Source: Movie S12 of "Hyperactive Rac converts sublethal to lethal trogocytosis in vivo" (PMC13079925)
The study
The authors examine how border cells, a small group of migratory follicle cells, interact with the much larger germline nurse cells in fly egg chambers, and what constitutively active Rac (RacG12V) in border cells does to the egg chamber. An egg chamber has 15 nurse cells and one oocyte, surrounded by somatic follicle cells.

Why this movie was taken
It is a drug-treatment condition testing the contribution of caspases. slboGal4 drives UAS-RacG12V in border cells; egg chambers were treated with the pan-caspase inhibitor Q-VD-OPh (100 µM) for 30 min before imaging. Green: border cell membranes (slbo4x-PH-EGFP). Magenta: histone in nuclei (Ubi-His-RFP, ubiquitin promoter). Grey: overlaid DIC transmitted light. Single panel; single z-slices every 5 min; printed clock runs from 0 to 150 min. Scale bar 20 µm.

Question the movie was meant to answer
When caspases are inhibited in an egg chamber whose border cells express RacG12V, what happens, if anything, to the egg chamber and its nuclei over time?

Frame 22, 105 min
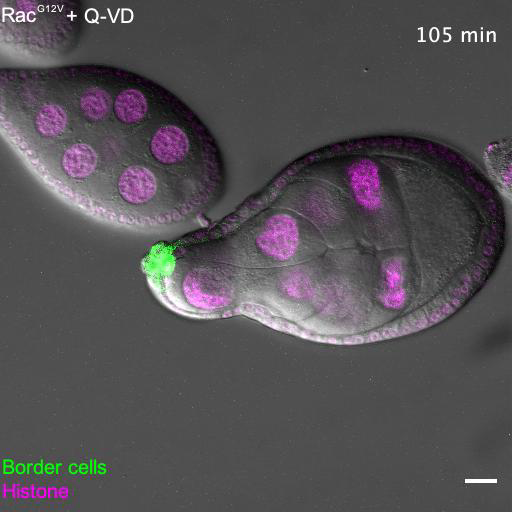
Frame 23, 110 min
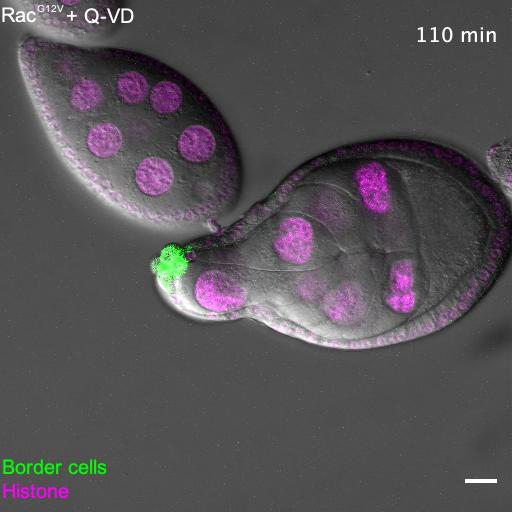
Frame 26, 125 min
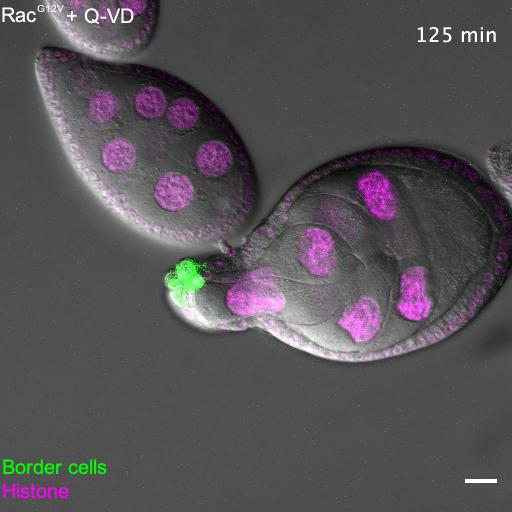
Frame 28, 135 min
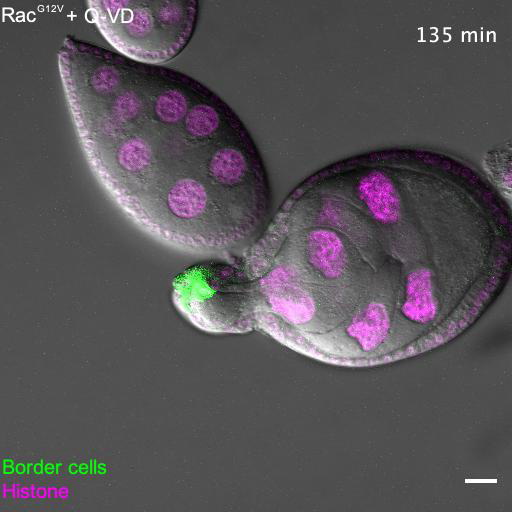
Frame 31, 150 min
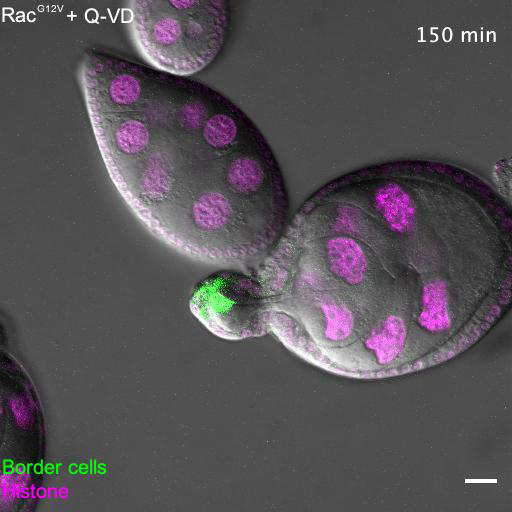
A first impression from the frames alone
A whole polyploid nurse nucleus is driven through the closing neck and leaves the anterior knob. Frames: the rounded nucleus elongates toward the neck (110-120 min), is wedged in it (125-130 min), lies behind it by 135 min and settles in the main chamber by 150 min. The notes measured about 21 µm in 10 min against 6-7 µm for neighbouring nuclei, so drift alone does not explain it. Established: large nurse nuclei normally stay anchored in their cells, and dumping normally moves cytoplasm toward the oocyte through ring canals. Inference: contraction at the anterior end squeezes germline backward, and the nucleus acts as a deformable plug. A large nucleus passing a tissue-scale constriction without fragmenting is unusual and was not the purpose of the movie.

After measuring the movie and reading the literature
A giant nurse-cell nucleus escapes a pinching knob
In one fly egg chamber (1 of 1 with this treatment) carrying overactive Rac border cells and given a caspase blocker, the front end pinches into a knob and the large nurse-cell nucleus there moves backward through the neck, after which no nucleus is seen in the part of the knob sampled; what drives it is untested.

This is one nucleus in one chamber (1 of 1 with Q-VD), seen in single slices; 0 of 5 other movies show the event. The tests that would establish a cause (z-stack, flow tracer, neck ablation) cannot be run here.

In this egg chamber RacG12V border cells sit at the anterior tip and Q-VD blocks caspases. From about 60 min the tip pinches into a knob holding the border cells and part of the front nurse cell. Between 115 and 140 min the nucleus of that cell leaves the knob.

The movement is real. The nucleus overlaps its previous outline by at least 56 % at each step, and its section area holds near 1,800-2,000 px to 135 min. It moves 21.9 µm in 10 min (120-130 min) while the other four tracked nuclei move 7.3-12.6 µm. Beyond chamber shift and rotation it advances 27.5 µm in 20 min; the border cells 4.2 µm; leave-one-out errors of the reference nuclei reach 10.6 µm, because the chamber itself deforms. The sampled knob interior then has no histone signal. The 'rounding' at 95-110 min is mostly a change of optical section.

A nucleus forced through a closing hole is overstated. Length/width stays at 1.22-1.31 at 115-130 min, with the walls about one nucleus-width apart; by eye the gap narrows to 16 and then 12 µm behind it. Strong deformation (1.77, 2.54) comes once it is through. A dim lobe separates in the slice by 145-150 min, so intactness is undecided.

Nurse-cell borders remain visible above and behind it, suggesting that it stays in its own elongated cell; against this, part of its profile overlaps the upper border at 125-135 min. The likeliest account is that contents of the front nurse cell move backward as the tip pinches. Against a general squeeze, nuclei A and L barely shift relative to the border cells (5.3 and 1.8 µm). Active squeezing, passive closure behind a shrinking germline, and bending against the neighbour are not separated.

The paper mentions shrinkage, nuclear deformation and shape change under Q-VD, citing this movie, and Fig. 4H shows the emptied knob without comment. Nearest other opened work: nurse nuclei lodging in ring canals and an anterior-high pressure gradient. What is left as new is a single, unexplained passage, a local result of a shape change the authors already mention.

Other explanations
1. Germline shrinkage pulls the cell back and the follicle layer closes passively behind it (about 25 %; cannot be separated from squeezing here). For: the paper's account, and germline retreat without a neck in 2 of 4 RacG12V movies. Against: Q-VD reduces shrinkage. Germline area of this chamber was not measured.
2. Bending against the neighbouring egg chamber shapes the neck and pushes the nucleus (about 10 %, or a contributor). For: the neighbour swings and presses on the upper side at 105-150 min, and its own nucleus moves 13.0 µm at 120-130 min. Against: the neck also indents on the free lower side.
3. A different nucleus rolled into the slice (about 4 %). Against: unbroken overlap, steady area, empty sampled knob. For: a real section change at 95-110 min, and a second out-of-focus nucleus could explain the dim upper lobe.
4. Active motor- or actin-driven transport within the cell (about 1 %): nothing in the movie bears on it.

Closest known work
Nearest opened: PMC13079925 (source), same chamber; reports shape change, shrinkage and nuclear deformation. Left as new: the passage of this one nucleus and the knob left without visible nucleus.
PMC12915960 (opened): nurse nuclei lodge in ring canals when FRL or Ena actin cables are lost. Same: a displaced nurse nucleus meets an opening. Differs: intracellular ring canals, stage 10B, germline actin loss, no tissue neck.
PMC7703951 (opened): anterior nurse cells have the highest pressure, bulge backward and are confined by basement membrane. Same: a pressure gradient that could drive such motion. Differs: normal growth, no displaced nucleus.
PMC13199287 (opened): nurse cells detach from anterior follicle cells without E-cadherin during dumping; no neck or passage in the passages read.
PMC10335704 (opened): basement membrane constriction affects border-cell migration; no nuclear expulsion in the passages read.
PMC10617605 (abstract only): nuclei migrating through constricted spaces in C. elegans P cells; actin and motor dependent.
PMC7958293 and PMC9340552, on dumping flow and nuclear repositioning, could not be opened, so a closer precedent there is not excluded.

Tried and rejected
Swap by rolling: made unlikely for 110-140 min by overlap and area, but a section change at 95-110 min is real. Drift or rotation: rigid fit removes it, yet leave-one-out errors reach 10.6 µm, so the chamber is not rigid. Strong squeezing in the neck: came out against, by length/width. Crossing into another cell or a ring canal: not seen, though the profile overlaps the upper cell border at 125-135 min. Repeats: 0 of 5 movies. Lobing caused by the neck: not specific, as nucleus A is lobed from frame 1. Not run: germline or knob area, cytoplasm flow, objective neck width.

